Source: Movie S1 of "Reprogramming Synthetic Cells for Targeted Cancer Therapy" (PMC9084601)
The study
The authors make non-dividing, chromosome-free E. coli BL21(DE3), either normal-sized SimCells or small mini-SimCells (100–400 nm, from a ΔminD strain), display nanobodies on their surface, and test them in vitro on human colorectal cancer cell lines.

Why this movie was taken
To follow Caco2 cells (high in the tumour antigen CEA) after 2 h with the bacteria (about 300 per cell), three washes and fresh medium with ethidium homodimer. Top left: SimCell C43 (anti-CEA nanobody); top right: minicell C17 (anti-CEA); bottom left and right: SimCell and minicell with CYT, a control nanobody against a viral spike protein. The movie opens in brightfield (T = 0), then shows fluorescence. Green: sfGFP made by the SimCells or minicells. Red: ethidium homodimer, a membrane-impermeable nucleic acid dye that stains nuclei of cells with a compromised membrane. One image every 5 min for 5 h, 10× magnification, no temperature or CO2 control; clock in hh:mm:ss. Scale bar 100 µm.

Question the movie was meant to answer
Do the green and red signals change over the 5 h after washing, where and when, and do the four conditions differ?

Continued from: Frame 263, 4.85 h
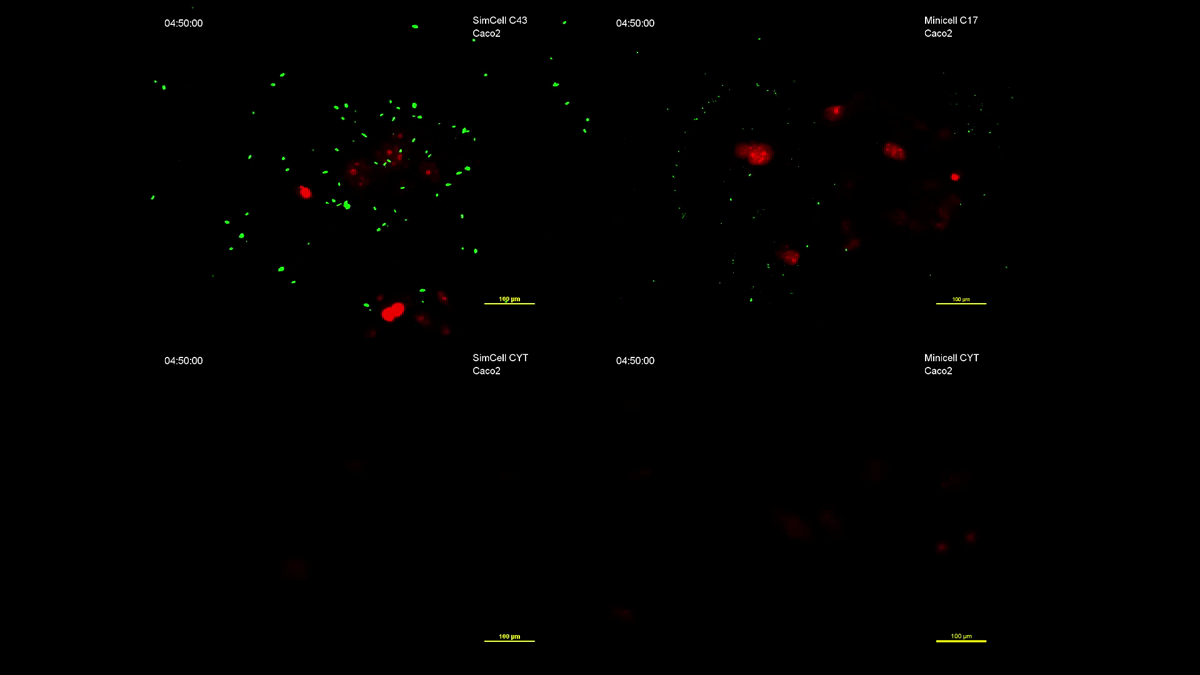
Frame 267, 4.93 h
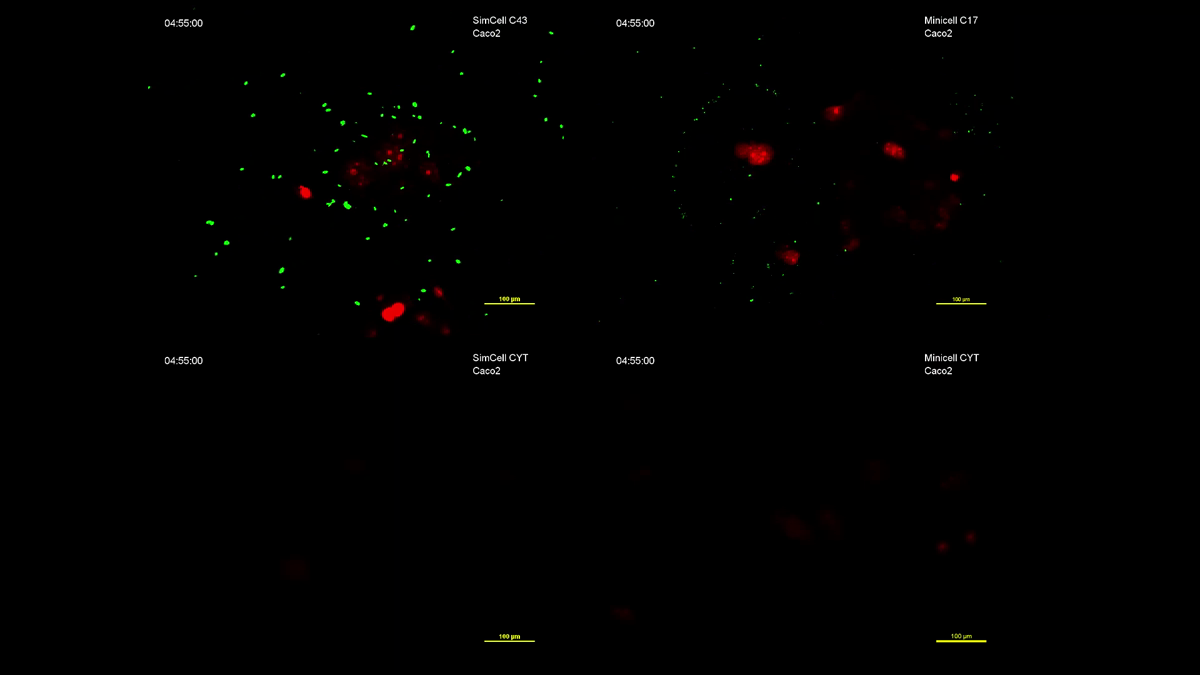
The nanobody–CEA grip holds to nearly the end, while membrane leakage stays uneven from cell to cell. Beside the bright C43 pair, one dim Caco2 nucleus shifts about 13 µm toward the main island, becomes more compact and gains over a third in ethidium signal, while its dim neighbours stay put. That cell may be retracting or loosening as its membrane fails, although tilt or focus could explain part of the gain over five minutes.

C43 SimCells over the island's interior, its largest clump and the row at the far margin hold. Three separate rods next to that clump gather into one forked body, which fits bacteria sticking together in the current rather than dividing. At the margin facing the bright pair, one of two paired rods stays while the other apparently slides about 40 µm. Free bacteria drift roughly 25–70 µm, and the SimCell that had paused beyond the pair moves on by about 20 µm.

Most C17 minicells hold. The C17 nucleus far from their arc keeps filling, by about a tenth, while the brightest ones are level. Both CYT fields remain without sfGFP.

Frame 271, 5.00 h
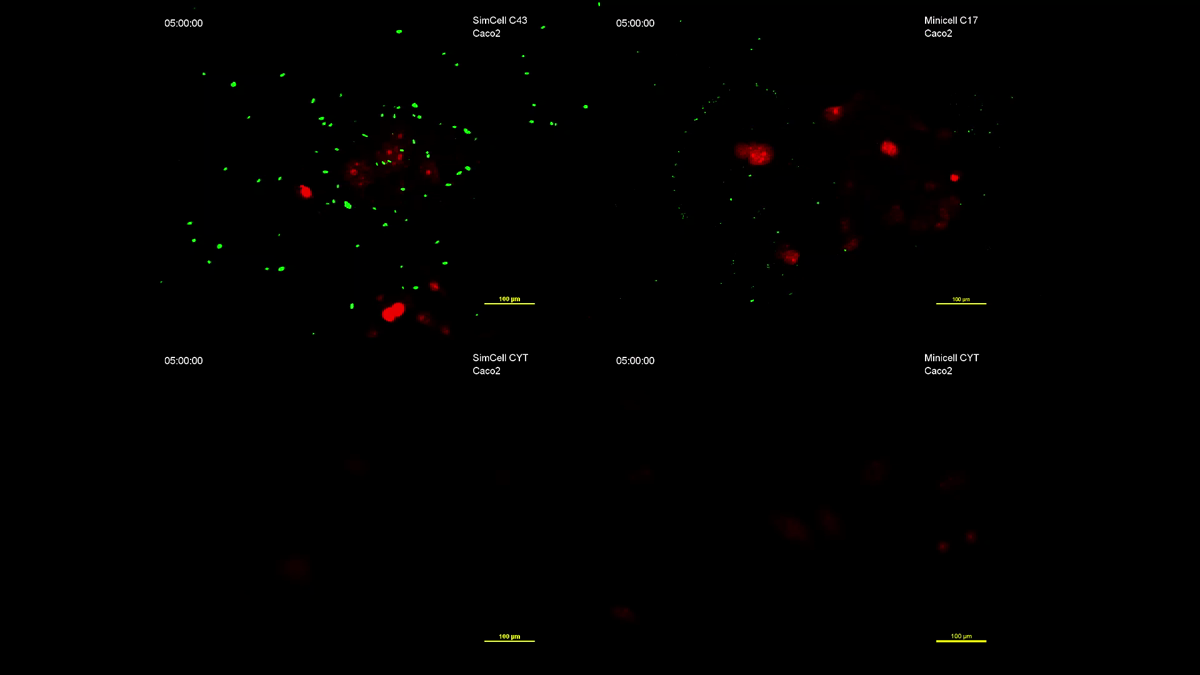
Membrane failure advances most visibly in two already-leaking Caco2 cells. In the C17 field, the nucleus far from the minicell arc becomes brighter, rounder and more compact, shifting about 10 µm. This fits a dying cell contracting or its chromatin condensing, though a focus change could add to it. Beside the bright C43 pair, the loosening nucleus shifts another 14 µm toward the island and brightens slightly, strengthening the case for loosening. Dim nuclei beneath the C43 SimCells gain a little, and so do the faint CYT patches.

C43 SimCells in the island's interior and its largest clump hold. The forked body beside that clump separates into at least two rods, so their contact was brief. Free bacteria drift unevenly, from about 10 to 60 µm, and a few stay put.

Most C17 minicells hold. Over five hours, sfGFP retention needed the anti-CEA nanobody. Ethidium entered earlier and more strongly in both anti-CEA fields, but it also appeared late in both controls and did not track bound bacteria. One field per condition cannot establish that bacteria caused the difference.

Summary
Caco2 cells displaying CEA hold bacteria that carry anti-CEA nanobodies, probably through several bonds each. After washing, C43 SimCells covered the main island and C17 minicells lay mostly over the thin part of theirs, with a persistent arc along its margin. Neither CYT field retained sfGFP. From about 1:30, roughly four in five interior SimCells held over any 15 minutes, but only about one in ten outside the island, where a weak, shifting current carried them. Losses added up: sfGFP area over the C43 island peaked near 1:15–1:30 and fell about 40% by 5:00, while bodies outside rose from about 5 to nearly 40. C17 dots dipped to about 45 at 1:00 and returned at once, a focus effect, then declined from about 100 near 3:00 to about 55 at 5:00.

Ethidium entered Caco2 nuclei selectively and gradually. One tip cell was already stained at 0:00. From about 1:30, two nuclei in the sparsely covered neighbouring C43 island filled, strong by 3:10, and C17's central nuclei began a steady rise. A dim third C43 nucleus shrank to about a third of its area after 2:00. Spots beneath the dense C43 SimCells rose from about 2:45. Faint fixed patches became visible in both CYT fields from about 3:20, with two compact spots in minicell CYT distinct by 4:25.

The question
The movie answers this partly. It shows clearly that sfGFP retention differs: both anti-CEA strains remained from 0:00 to 5:00, while CYT showed only one passing dot at 3:55. sfGFP shifted through drift, release and focus. Most C43 bodies enlarged early, leaving about 70% more sfGFP area at 1:20 with no more bodies; part was defocus, and growth is not demonstrated. Ethidium rose with time in all four fields, but appeared nearly two hours later in CYT and ended roughly 5- to 20-fold weaker there (compare 2:00, 3:25, 4:25 and 5:00). Its position did not follow the bacteria: the strongest C43 nuclei lay where few SimCells were retained, and C17's had no minicells directly on them. With one field per condition, islands of different shape and no temperature or CO2 control, the movie cannot show that bacteria caused the membrane failure. Equal sfGFP brightness and display settings are also unverified.

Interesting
First, much of the late ethidium, including the faint CYT patches, falls on or near granular, vesicle-rich patches already visible in brightfield at 0:00. Those cells may have been stressed, piled up or dying beforehand. I am moderately confident. Imaging with dye before adding bacteria, across many islands and untreated wells, would test this.

Second, the two C43 islands retained SimCells very unequally, and C17 minicells favoured thin regions. CEA could differ between and within islands; in other colorectal cancer lines, CEA-high and CEA-low cells coexist (PMC5348349). Confidence in the uneven retention is high, in the cause low. Staining CEA in the same fields, with focal stacks, would test it.

Third, drifting C43 bacteria accumulated and many bodies enlarged although SimCells cannot divide. Inflow, release and defocus probably explain most of this, but a few bacteria that kept their chromosome could contribute: in earlier SimCell cultures, about 6–9% were estimated to be parent cells before antibiotic purification (PMC7104398). Confidence is low. Plating for colonies, a DNA stain on the bacteria and single-bacterium tracking at higher magnification would separate these.

